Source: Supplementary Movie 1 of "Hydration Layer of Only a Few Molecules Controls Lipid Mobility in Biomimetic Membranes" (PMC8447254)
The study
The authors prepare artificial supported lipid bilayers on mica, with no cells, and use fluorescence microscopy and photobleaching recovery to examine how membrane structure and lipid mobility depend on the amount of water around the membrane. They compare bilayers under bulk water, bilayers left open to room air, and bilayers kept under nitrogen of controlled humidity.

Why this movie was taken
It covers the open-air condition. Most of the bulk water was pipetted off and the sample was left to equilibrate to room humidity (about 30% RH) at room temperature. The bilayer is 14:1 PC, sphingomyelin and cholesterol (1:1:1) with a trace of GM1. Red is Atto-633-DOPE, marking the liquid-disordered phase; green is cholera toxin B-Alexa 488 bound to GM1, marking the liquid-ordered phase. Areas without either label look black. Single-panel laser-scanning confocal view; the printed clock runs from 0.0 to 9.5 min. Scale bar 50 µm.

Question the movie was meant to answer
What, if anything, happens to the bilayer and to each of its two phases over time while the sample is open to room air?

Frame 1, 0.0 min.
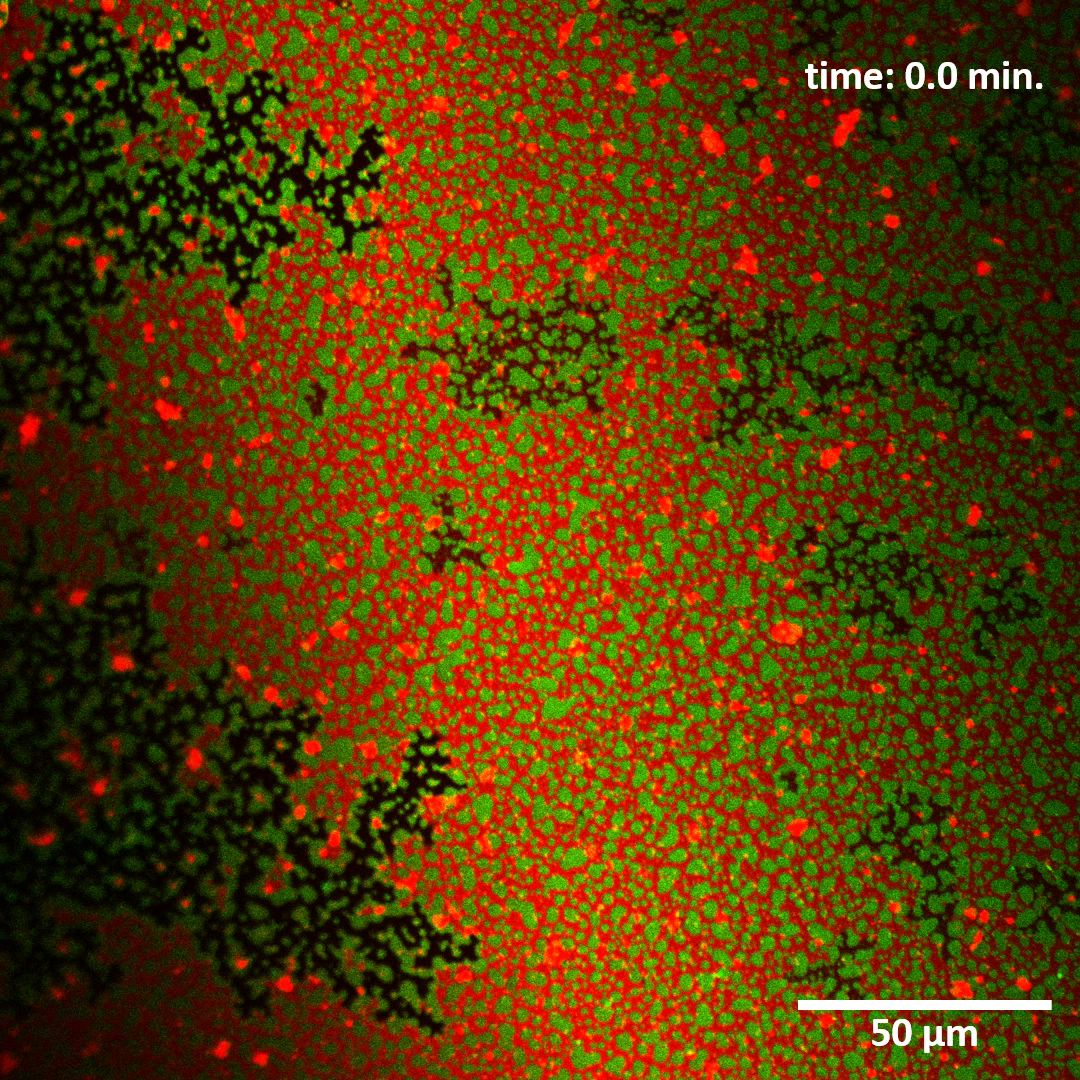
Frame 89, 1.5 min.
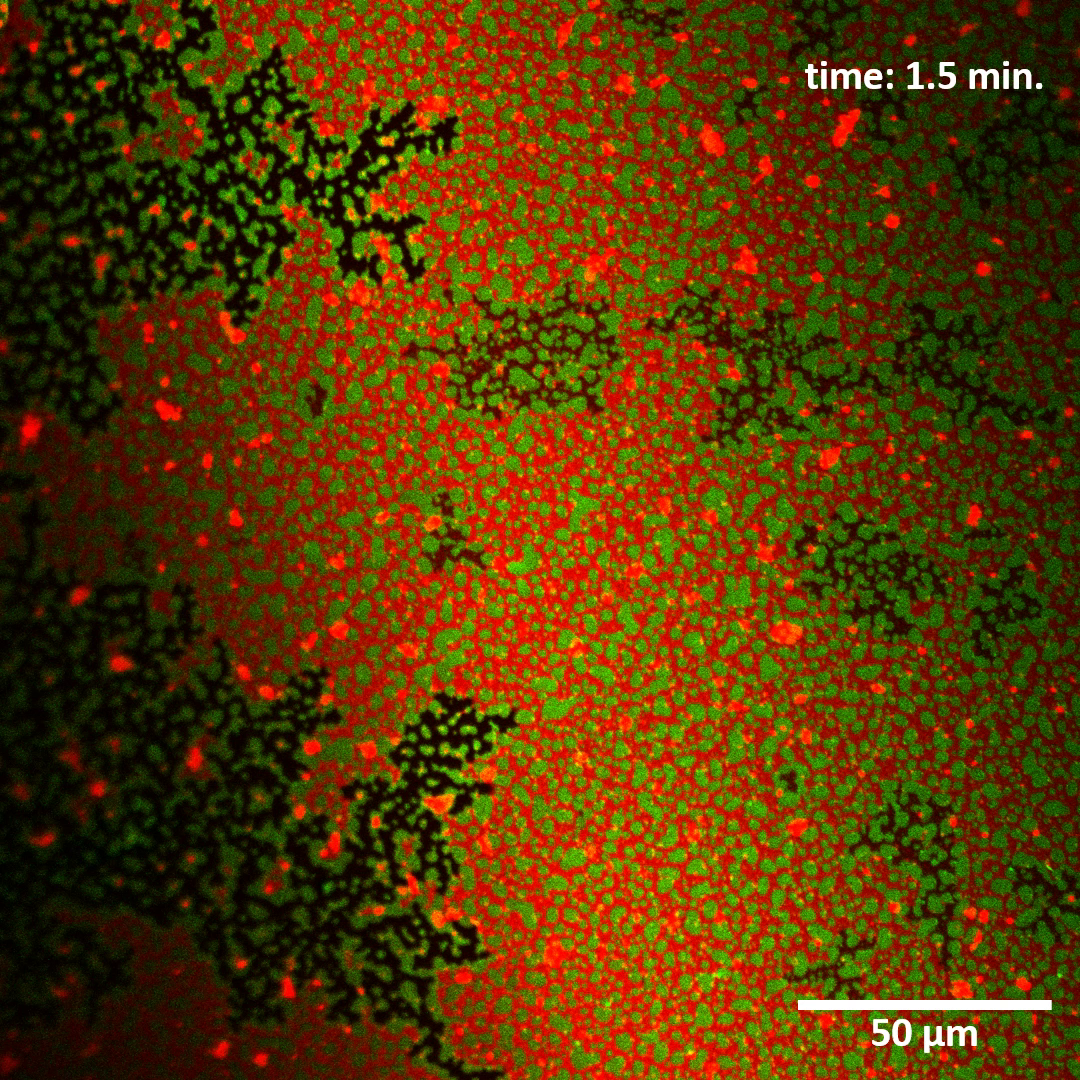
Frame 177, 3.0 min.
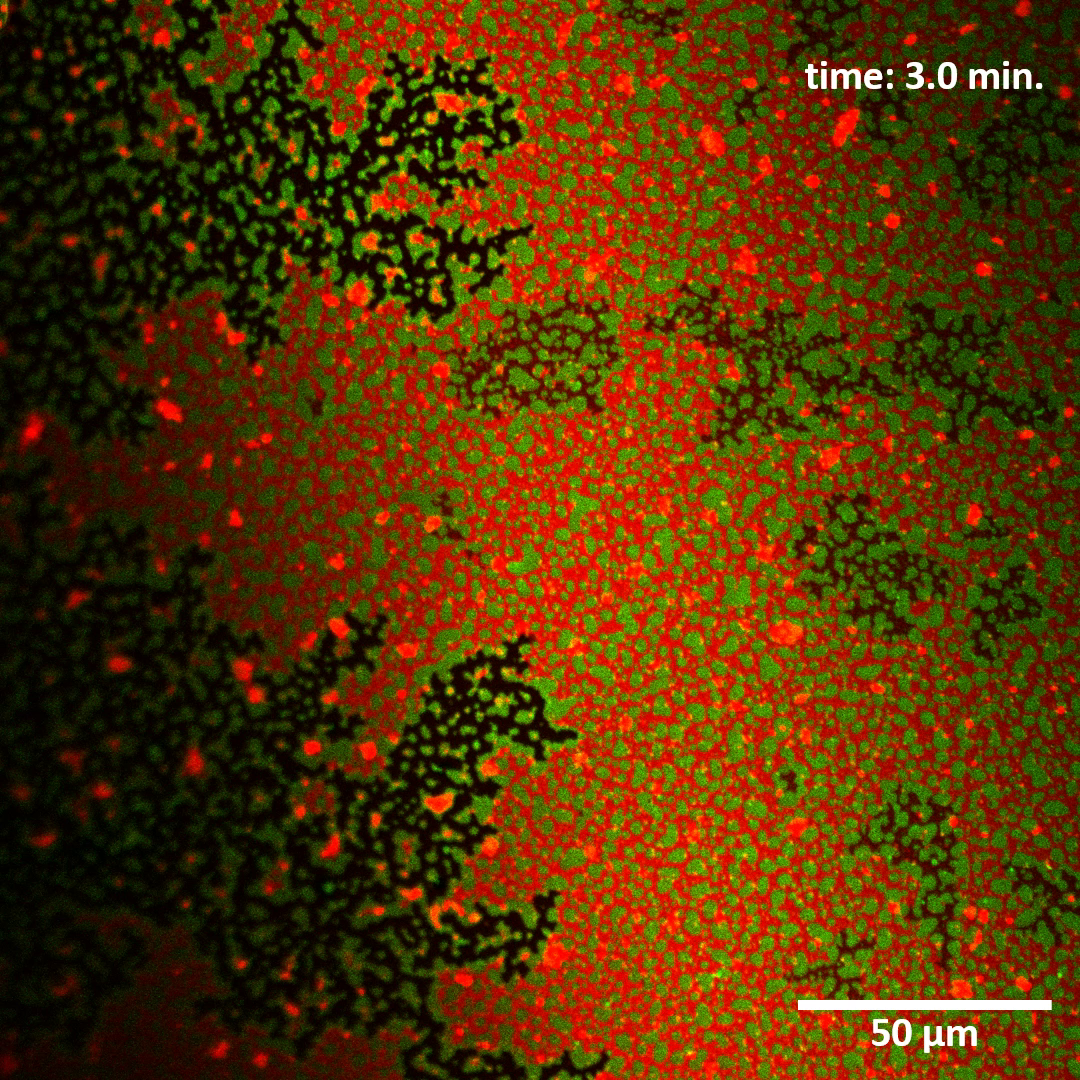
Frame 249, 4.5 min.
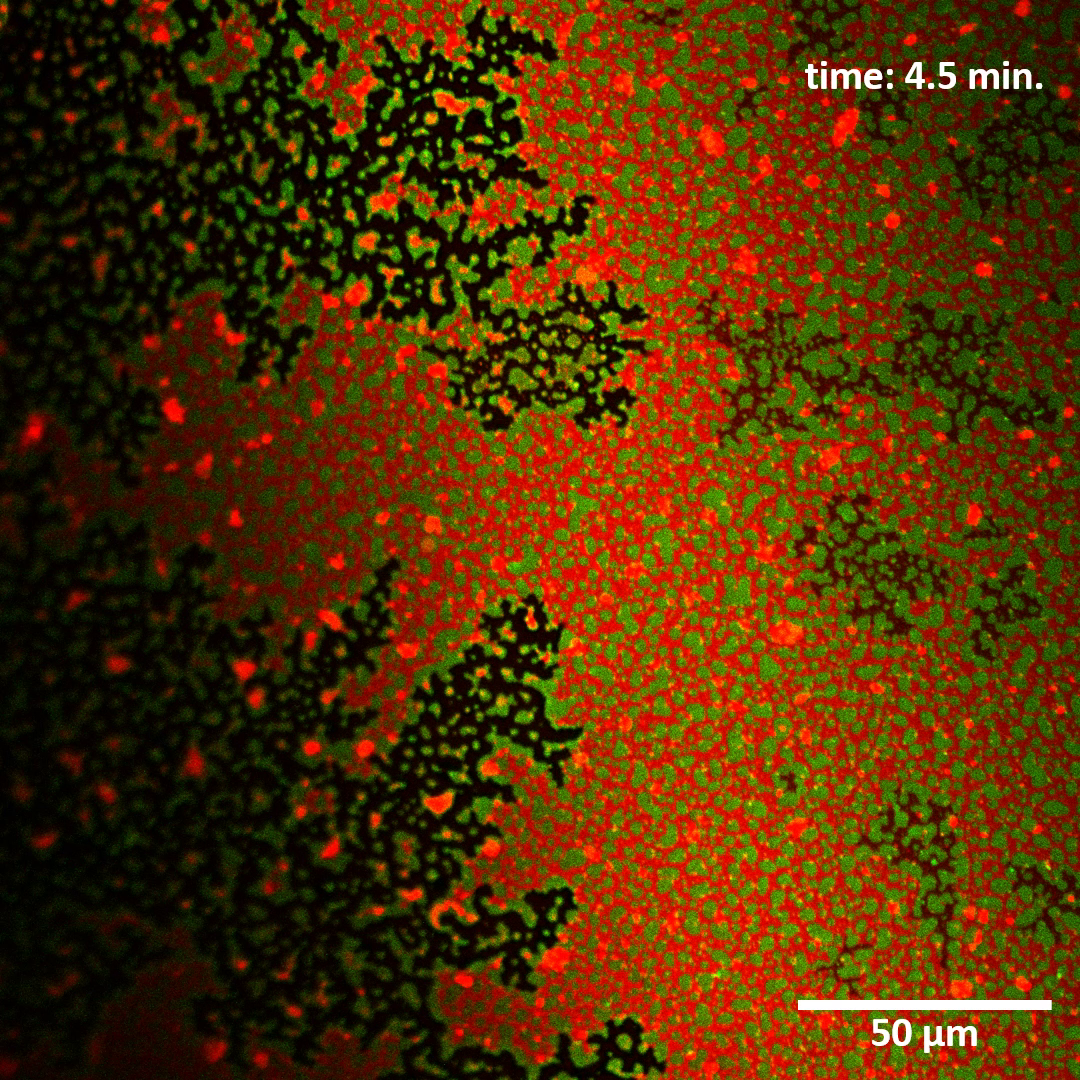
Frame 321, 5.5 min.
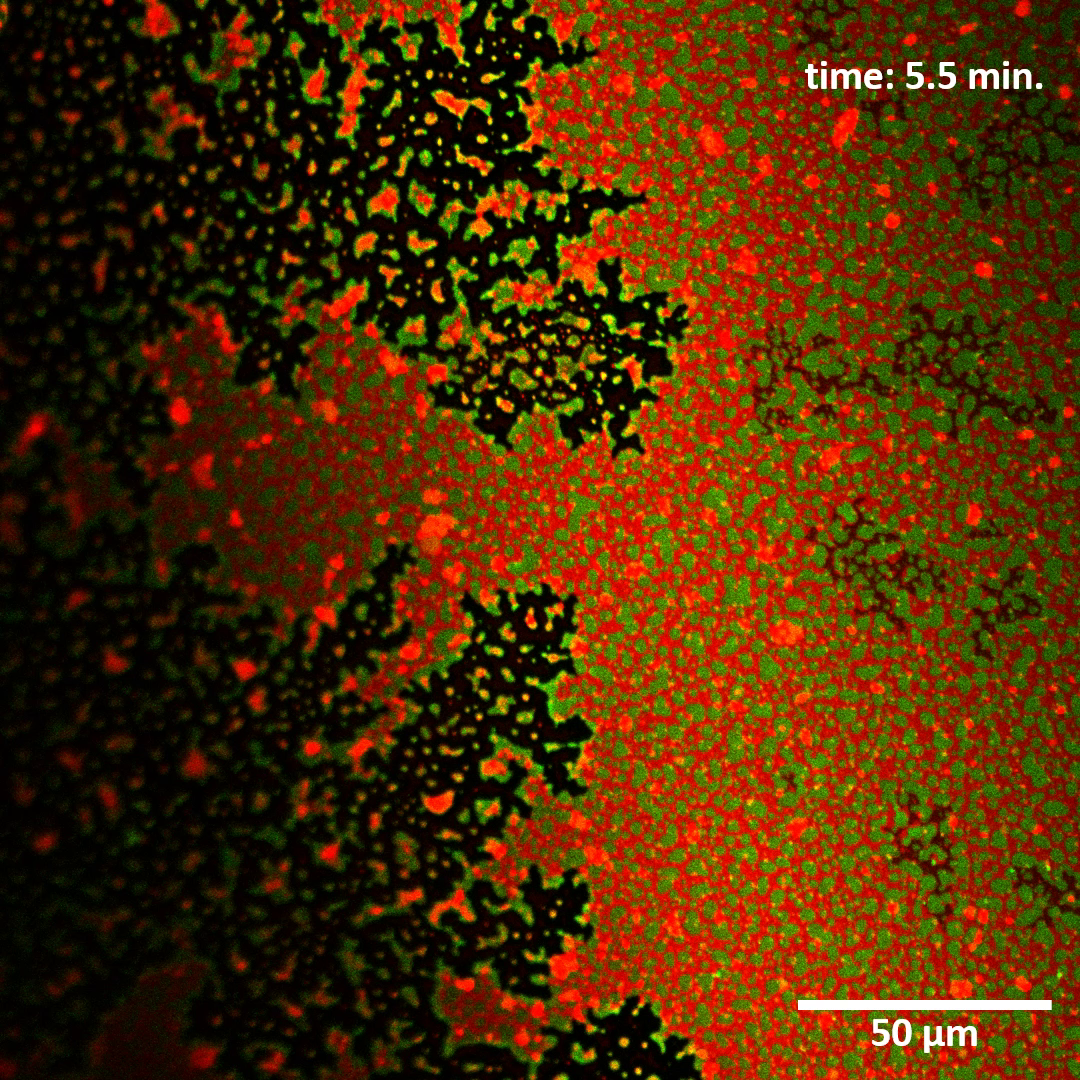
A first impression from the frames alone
The bilayer heals ahead of the front while it is destroyed behind it. The sheets show old defects regaining Atto-633-DOPE between immobile ordered islands. The smallest seal by about 4.5 min, those farther off by about 7.0-7.5 min, and the defect nearest the front fills from its front-facing side. The background predicts only damage or survival, not repair. Inference: lipid displaced at the front raises lateral pressure and drives fluid disordered lipid through fixed obstacles. Filling from unfused aggregates could look the same.

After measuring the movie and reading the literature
Drying membrane refills old holes before it peels
In one movie of an artificial membrane drying on mica, old gaps tens of micrometres ahead of the peeling front stayed open for about 3.5 minutes and then refilled with fluid lipid flowing around stationary ordered islands.

The first reader said old gaps in this drying membrane heal ahead of the peeling front, and inferred that lipid pushed from the front drives it. The healing is real in 6 of 7 measured gaps. The cause is untested: the one within-movie test that could separate distance to the front from left-right position came out empty, and the paper has no other movie.

What is seen. In the gaps the fluid phase (Ld) is missing while ordered (Lo) islands remain: red there first equals haze over Lo and later equals intact Ld. Because the right side brightens optically, each gap was measured against its own Lo and Ld neighbours; the fill index stays near zero to 4.0 min, then rises to about one. Five distant gaps total 744 um2 at 3.5 min, 433 at 5.5 and 8 at 7.5. Of 38 pieces never reached by the front, 37 were still at least 90% open at 3.5 min; all 42 pieces measured refilled. A small gap near the fronts closes earlier, from about 1.5-2.0 to 4.0 min. Islands hardly move, and 87% of new filling grows from existing Ld. The nearest large gap does the opposite: it shrinks slightly, goes black at 4.0 min and joins the front.

What is inferred. Waiting beside fluid membrane shows that the far gaps needed a trigger. Onset coincides with faster stripping and with bright lipid piling up at the front; closing and stripping rates correlate (rho 0.60), and the lipid needed is under a tenth of the area stripped meanwhile. Nearer pieces close first (rho 0.46-0.52), but position explains this equally well. Against front drive: stripping was as fast at images 2-3 with no far closure, only 2 of 5 far gaps clearly fill from the front side, and Ld ahead does not brighten. A water-film change at about 4 min could both speed the front and free Ld to spread. Aggregates add some lipid; one isolated patch grows inside a gap, but most aggregate loss came earlier.

Literature. The source text, Fig. 1, S1 and S2 report delamination, aggregates and dragged lipid, not refilling; Figs 2, S3 and S9 concern controlled humidity. The nearest opened precedent is vesicle compression by an evaporating interface. Backfilling by fluid bilayers is ordinary; what remains unreported is its delayed, remote occurrence ahead of a drying front, in one field of one sample.

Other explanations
1. A water-film change at about 4 min (thinning, salt concentration, surface tension) both speeds the front and lets Ld spread. For: D1 blackening, front speed-up and onset coincide; x predicts timing as well as distance does. Against: D2 began at 1.5-2.0 min, close to the front. Untested. About 38%.
2. Ld-rich aggregates supply the lipid. For: bright-spot area on the right falls 366 to 157 um2 and one isolated patch grows inside D4; Fig. S3 at 85% RH shows large bright Ld-rich areas, not a test. Against: most loss (366 to 228) precedes healing, spot number is about flat during it (93 to 99), 87% of filling is contiguous. As main source about 12%; some contribution likely.
3. Lo material or cholesterol released by dehydration expands Ld (lead from PMC11056968). Against: Lo fraction in intact membrane stays 0.46-0.49. About 3%.
4. Artefact (focus, display, old bleached patches). Against: haze-corrected index, sharp advancing edges; bleached fluid Ld would recover, not stay sharp (paper D = 1.69 um2/s hydrated). About 2%.

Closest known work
PMC5680215 (opened by passages), nearest: an evaporating air-water interface compresses plasma-membrane vesicles so that they spread and rupture into supported patches. Same: a passing drying interface mechanically displaces lipid. Differs: vesicles at the interface, not old holes tens of um ahead in a phase-separated bilayer. 
PMC8447254 (opened, source): same movie; delamination and dragged lipid, no refilling.
PMC11056968 (opened, passage search only; otherwise abstract): dehydration moves cholesterol from Lo to Ld under controlled humidity.
PMC8752642 (opened by passages): sucrose-dried bilayers gain defects.
PMC5102442 (opened by passages): rupture modelling; no healing relevant here.
Left as new: delayed, remote refilling ahead of a drying front around fixed Lo islands. That fluid bilayers spread and backfill bare support is general knowledge, not tested against an opened paper.

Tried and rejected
Polynomial flattening, replaced by local Lo/Ld references. Island displacement away from the front: none found (the tracking was not validated on a known shift other than recovering the small global drift). Ld brightening as a sign of compression: not seen. Single trigger distance: fails (26-85 um). Front speed alone: fails at images 2-3. Distance independent of x: no effect. Gap size: no significant effect (rho 0.17). Slight growth of far gaps before healing (666 to 745 um2) not claimed, since dim early images bias the threshold. First shift script crashed, redone in a check. Literature: the searches in checks found no front-driven healing.

